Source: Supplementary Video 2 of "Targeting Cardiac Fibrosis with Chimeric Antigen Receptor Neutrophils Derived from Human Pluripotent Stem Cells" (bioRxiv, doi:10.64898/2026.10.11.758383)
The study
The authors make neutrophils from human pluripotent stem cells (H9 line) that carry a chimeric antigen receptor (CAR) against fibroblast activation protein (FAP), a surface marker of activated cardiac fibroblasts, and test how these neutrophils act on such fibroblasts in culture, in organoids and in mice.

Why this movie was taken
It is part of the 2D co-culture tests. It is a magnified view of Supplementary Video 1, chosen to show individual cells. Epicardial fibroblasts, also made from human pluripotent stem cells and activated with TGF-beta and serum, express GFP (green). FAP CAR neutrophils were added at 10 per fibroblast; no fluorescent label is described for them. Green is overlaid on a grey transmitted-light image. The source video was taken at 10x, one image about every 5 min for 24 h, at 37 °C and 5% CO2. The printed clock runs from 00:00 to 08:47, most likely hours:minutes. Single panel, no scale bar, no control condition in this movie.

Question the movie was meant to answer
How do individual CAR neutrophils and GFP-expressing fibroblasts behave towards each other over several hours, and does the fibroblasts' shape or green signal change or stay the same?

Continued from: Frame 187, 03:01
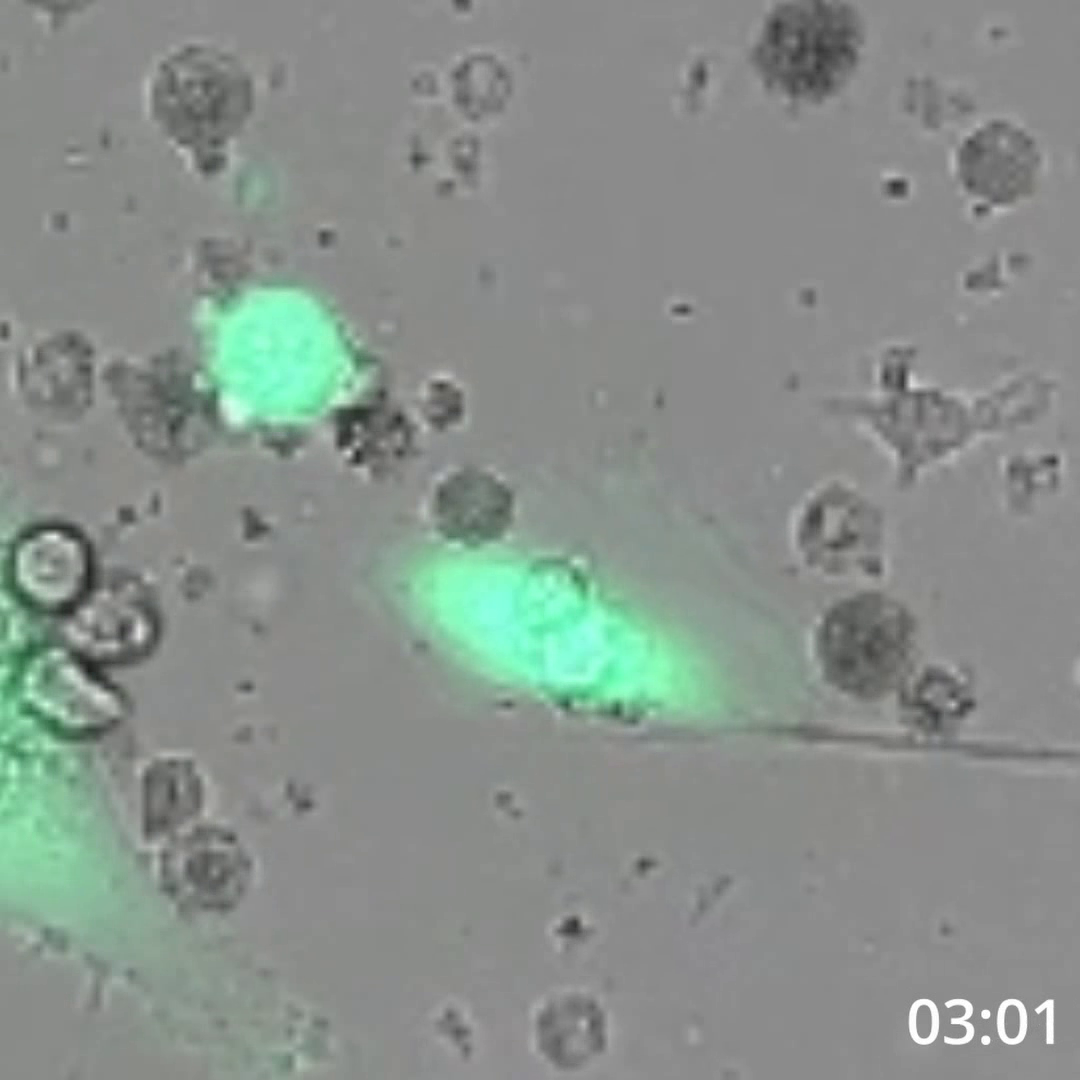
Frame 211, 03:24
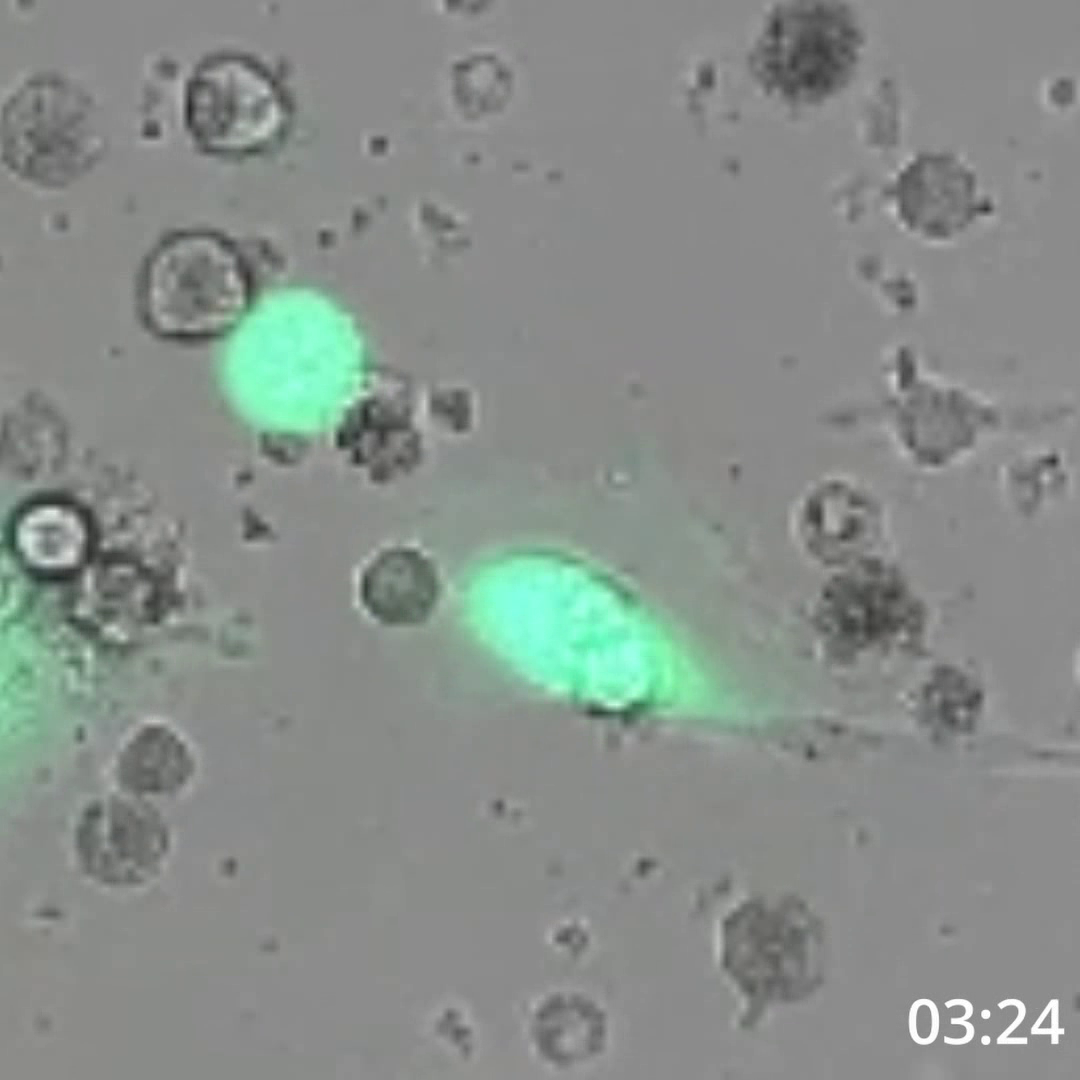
The brighter fibroblast is pulling in its body while its contacts rearrange. The pale round cell slides from its upper edge to its left tip by 03:20, then sits clear of the thick cytoplasm by 03:24, perhaps still over the faint lamella. The larger, sharply rimmed cell moves from the middle of the body to its lower edge by 03:24, where its dark rim begins to show at the margin, so attached cells shift across the fibroblast without letting go. The body shortens into an oval with a sharper upper rim, and its long right-hand process thins. This suggests contraction with weakening adhesion, which could be ordinary motility or the start of rounding. GFP is retained.

The third fibroblast loses its broad sheet by 03:05, then makes only brief, small protrusions. Beside it, a clear cell becomes ragged by 03:20 and is surrounded by granular material at 03:24, probably a failing neutrophil.

The dead fibroblast's core keeps its GFP as its surrounding beads disappear from view, by absorption, leakage or dispersal. Its left-hand neighbour leaves by 03:20, so that contact was transient; by 03:24 a clear, GFP-negative balloon touches the core, without visible uptake.

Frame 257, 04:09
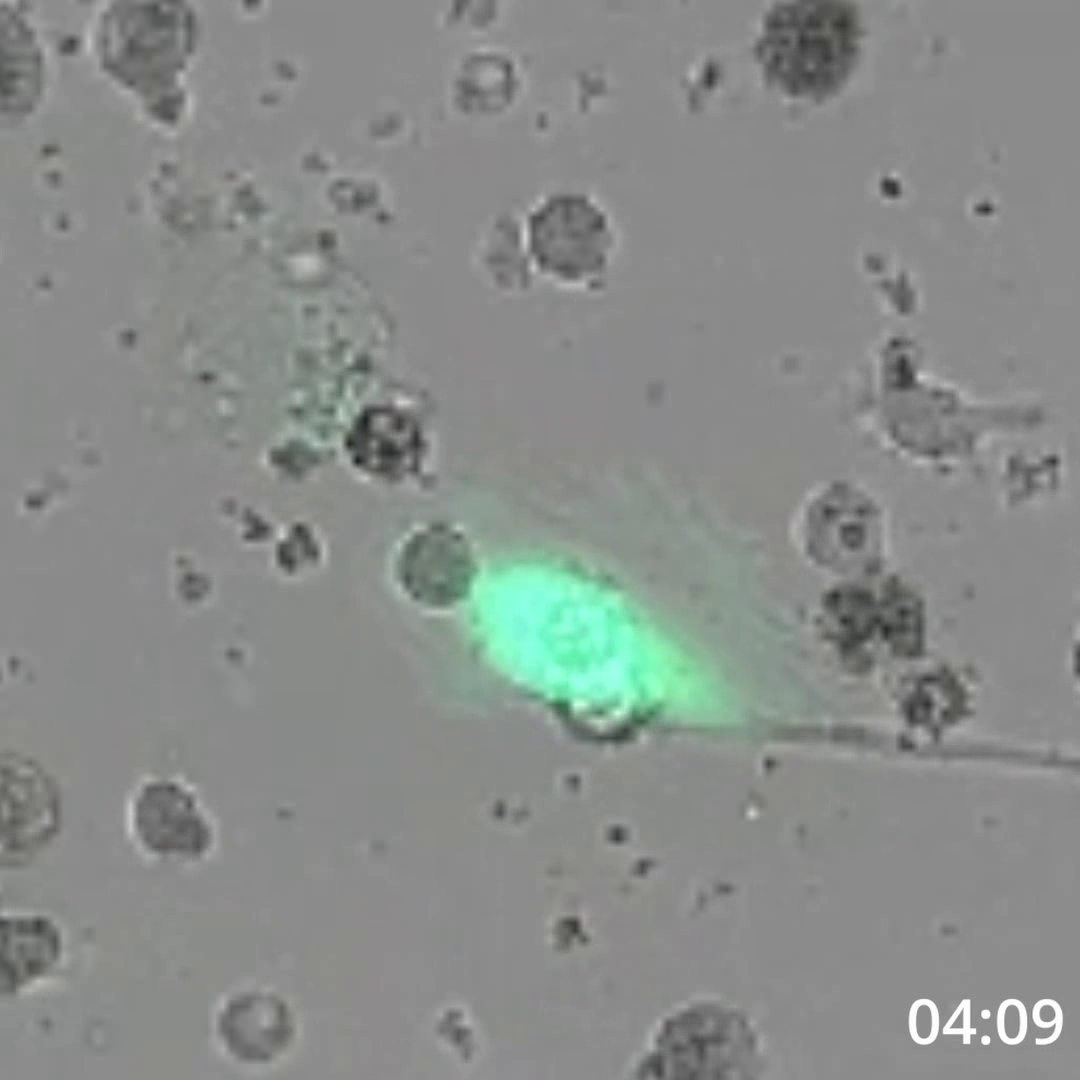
The dead fibroblast has now lysed: its sealed apoptotic body has gone into secondary necrosis, and its membrane no longer holds soluble protein. The ball first swells, gaining about a fifth in projected area between 03:31 and 03:41 while still bright, and shows granules on one side at 03:46. Its GFP then drains over about 20 min, to roughly three quarters at 03:51, 40% at 03:56 and an eighth by 04:06, leaving a ghost wider than the ball, with granular residue. The neighbour's steady GFP rules out general bleaching. Failing ion pumps probably let water in until the membrane became permeable, nearly three hours after detachment. The earlier smooth rounding may therefore have been partly swelling, not just compaction. Uncleared apoptotic cells commonly end this way; the dark granular cell beside it gains no clear GFP, so engulfment does not explain the loss.

The brighter fibroblast keeps its GFP and lamella, arguing that its earlier shortening was not terminal rounding. The pale round cell regains contact with its tip, and the sharply rimmed cell at its lower edge now overhangs the body, while its long process becomes a distinct, taut strand. The third fibroblast leaves view by 03:39, its fate unknown.

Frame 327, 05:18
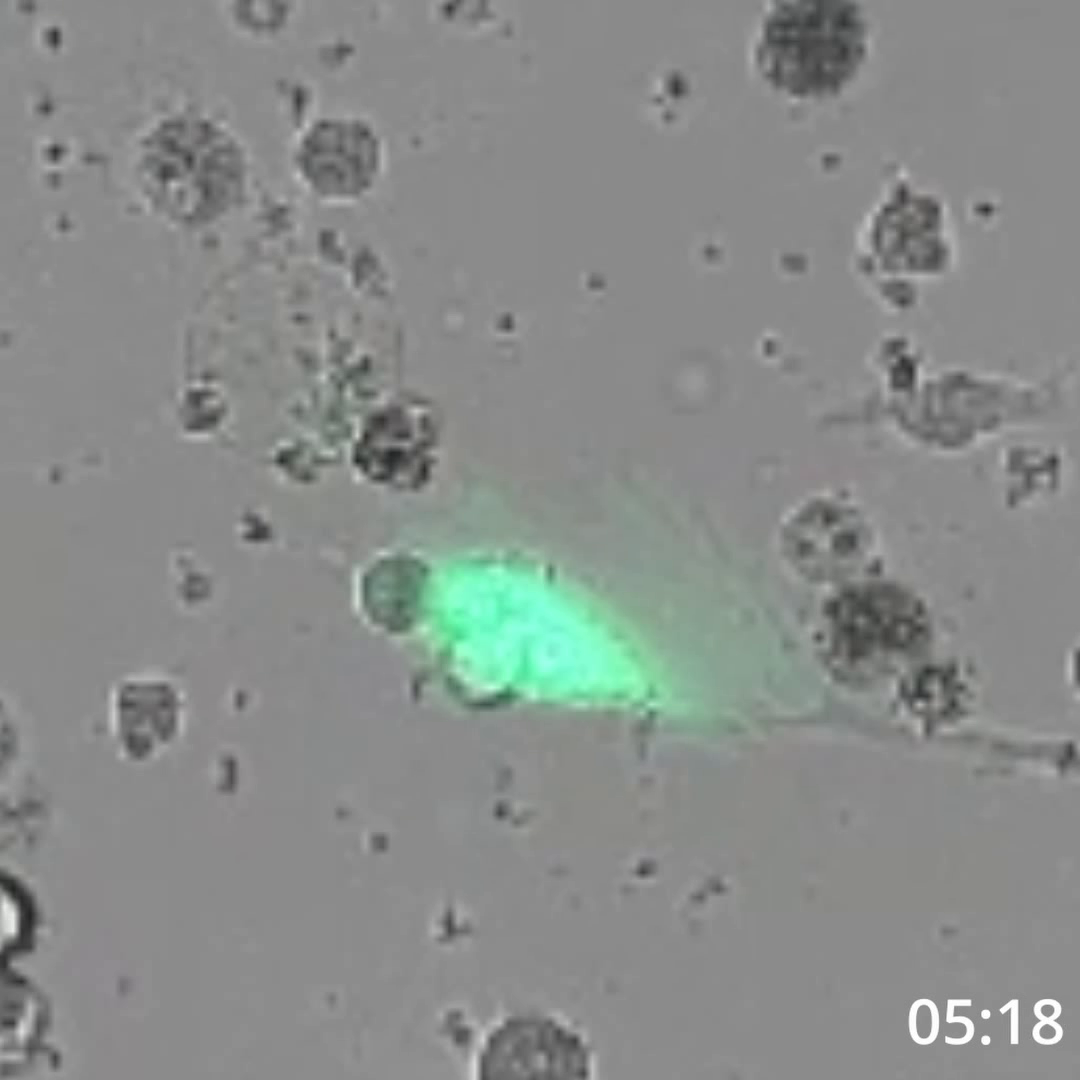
The surviving fibroblast is crawling slowly while carrying its attached cells, so this interval shows contact without killing. Its faint lamella pushes GFP-positive spikes past the pale round cell at 04:32–04:43, and the thick body then shifts the same way. That order fits protrusion and new adhesion followed by actomyosin contraction. Fine streaks fanning through the lamella are probably ruffles or folds along tension lines. The long rear process stays anchored, and GFP shows no sustained loss.

The pale cell travels with the leading tip. The lower round cell slides along the fibroblast's edge toward that end, moving farther than the body does, so its adhesion is mobile; active crawling or passive transport could explain this. The fibroblast may express little FAP, resist attack, or be touched by spent neutrophils.

The lysed fibroblast persists as a round outline with granular residue and fading GFP, and does not visibly shrink. The dark granular cell remains beside it without clear GFP gain, so clearance is slow or absent. An unlabelled cell nearby elongates at both ends but barely moves.

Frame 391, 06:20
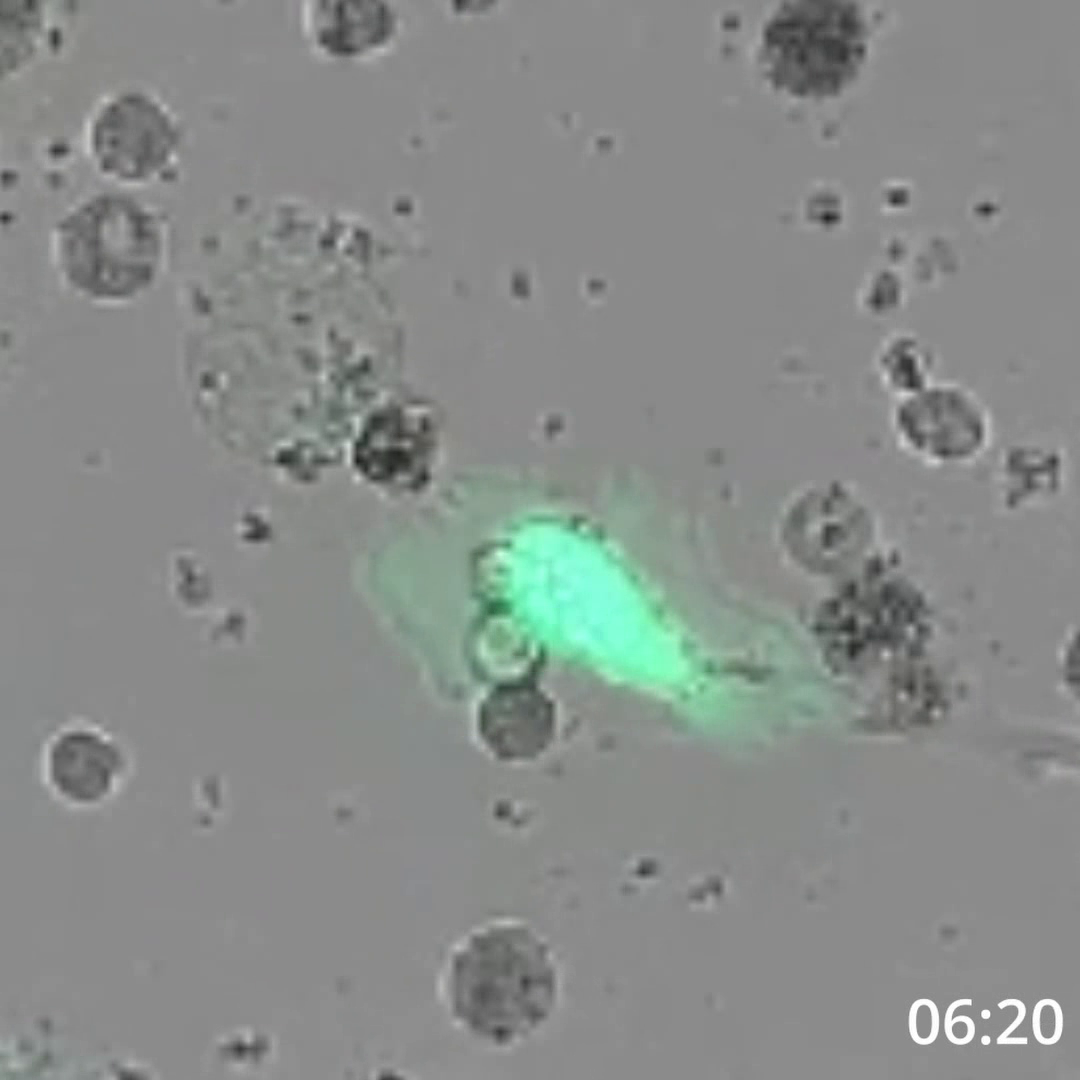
The surviving fibroblast is respreading rather than collapsing, even though its attached cells stay with it. Its lamella fans out past its left end from 05:39, while the thick body narrows and draws back from that edge. Protrusion and body movement are therefore uncoupled, so the earlier directional crawl does not continue. The anchored rear strand is distinct until about 05:49, then a broad GFP-positive sheet with wavy folds replaces its near part, probably as tension drops and actin drives new spreading. Retained GFP indicates an intact membrane.

The pale round cell slides around the tip to the underside by 06:03, where it meets the sharply rimmed lower cell and looks darker once off the lamella. By 06:20 the two form a chain with the small round cell that has ridden on the body since the start and now shows at its edge. All three early contacts therefore persist and move around without visible injury, which neither shows nor excludes a damaging synapse.

The elongated unlabelled cell withdraws both ends by 05:24, blebs from 05:29 until about 05:53, and is a smaller, smooth oval by 06:03. It does this in place, without GFP, and the sequence resembles the first fibroblast's collapse, so early death is likelier than recovery. The lysed ghost remains uncleared.

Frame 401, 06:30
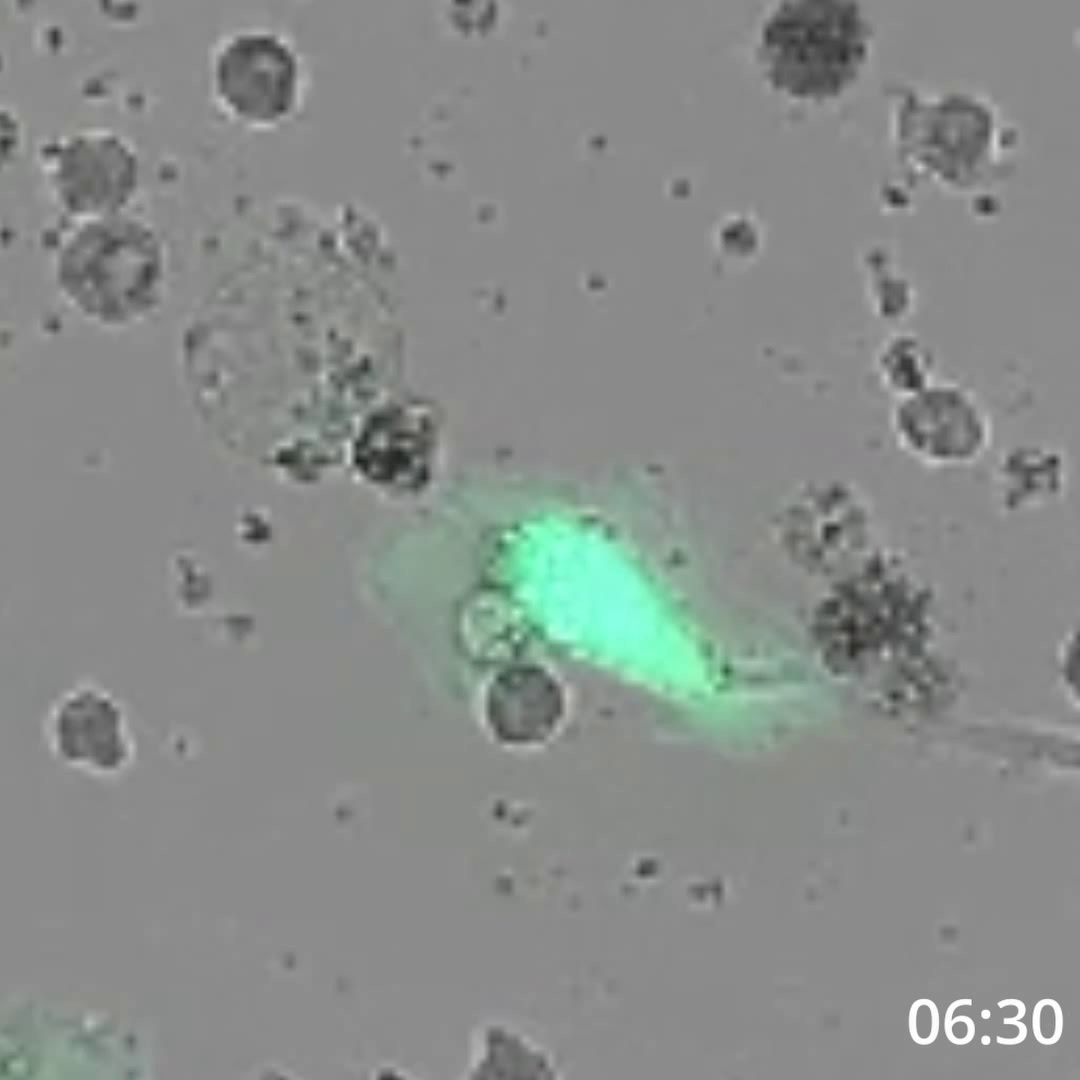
The surviving fibroblast is pulling itself back into line with its rear anchor, which suggests tension is returning after the recent respreading. By 06:25 its thick body tapers to a sharper point toward the rear, and a straight, dark strand runs from that point through the sheet where folds had been. By 06:30 the body has shifted slightly that way, and the lamella's outlines have become fainter. Renewed actomyosin pulling against a held adhesion probably explains this. GFP is retained, so the membrane is still intact.

The clear, sharply rimmed cell that has been attached since the start, and the darker one below it that slid round from the tip, shift only slightly and stay in contact, again without visible injury.

Among the unlabelled cells, a pale one near the rear strand loses its smooth outline by 06:30, leaving a granular cluster, probably as its membrane fails. A small cell away from the fibroblast goes from round to teardrop-shaped to lobed, so some probable neutrophils still change shape actively. A faintly GFP-positive, granular patch enters at the edge of view; it could be another dead fibroblast. The lysed ghost remains uncleared.

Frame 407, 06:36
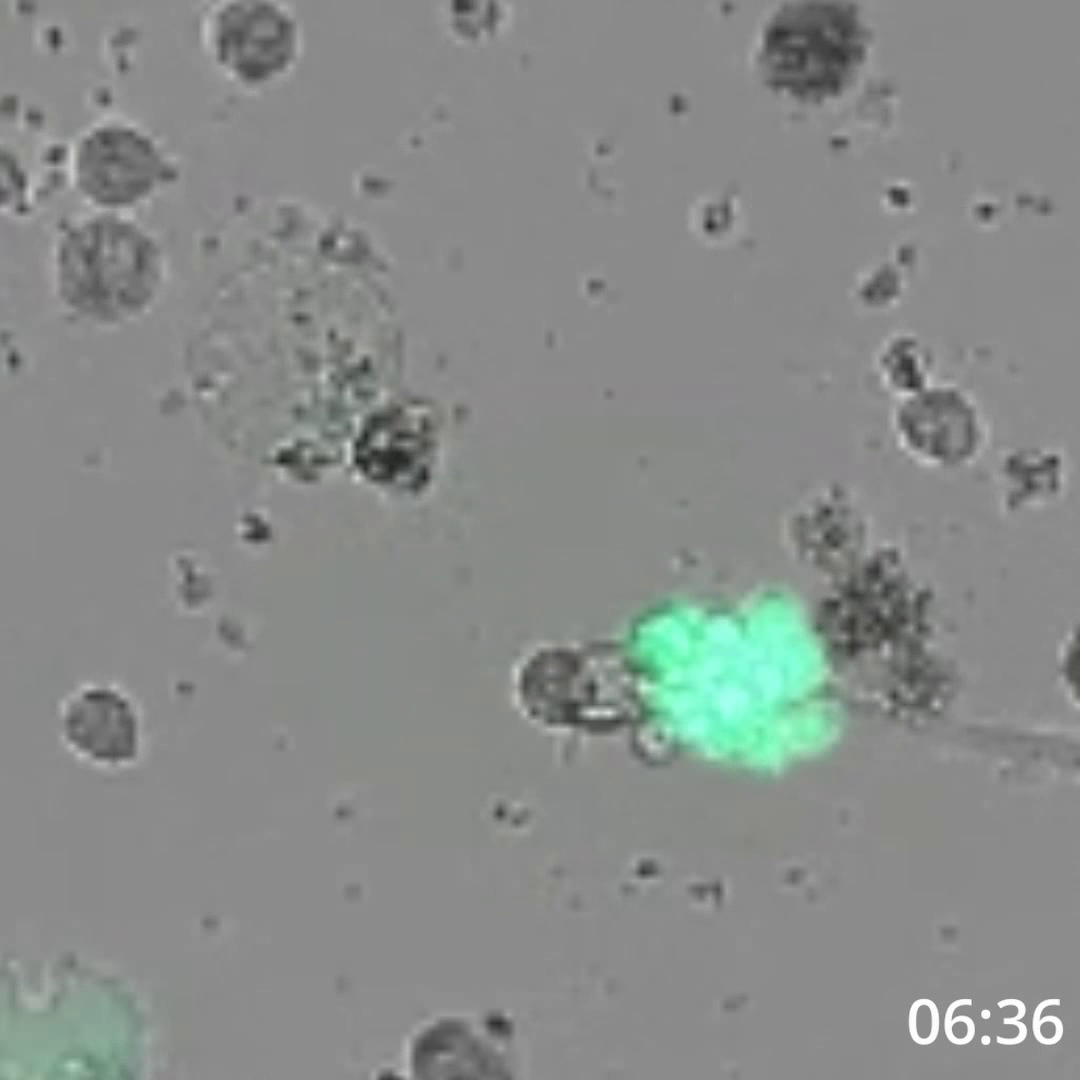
The fibroblast that survived more than six hours of neutrophil contact now dies, probably by apoptosis, collapsing much as the first did. It is unchanged to 06:34, but at 06:35 it is a tight cluster of rounded blebs with no lamella left, so the collapse fits within one step of the roughly five-minute imaging. Its front adhesions have failed and the body has recoiled toward its rear anchor, as expected if actomyosin keeps contracting. The pulling I read as renewed tension at 06:25–06:30 may have been the first stage of this. The blebs hold GFP brightly, so membranes are still largely sealed.

The clear cell, attached since the first image, is dragged more than its own diameter with the recoiling body, which shows real adhesion. Its darker partner shifts by less than half a diameter, so its hold is weaker, although both line up beside the blebs. Prolonged contact could have delivered cumulative damage, but stress or spontaneous death remains possible without a control.

The GFP-positive patch at the edge of view now shows a broader, scalloped sheet, so it may be a living fibroblast rather than a dead one. The lysed ghost is unchanged.

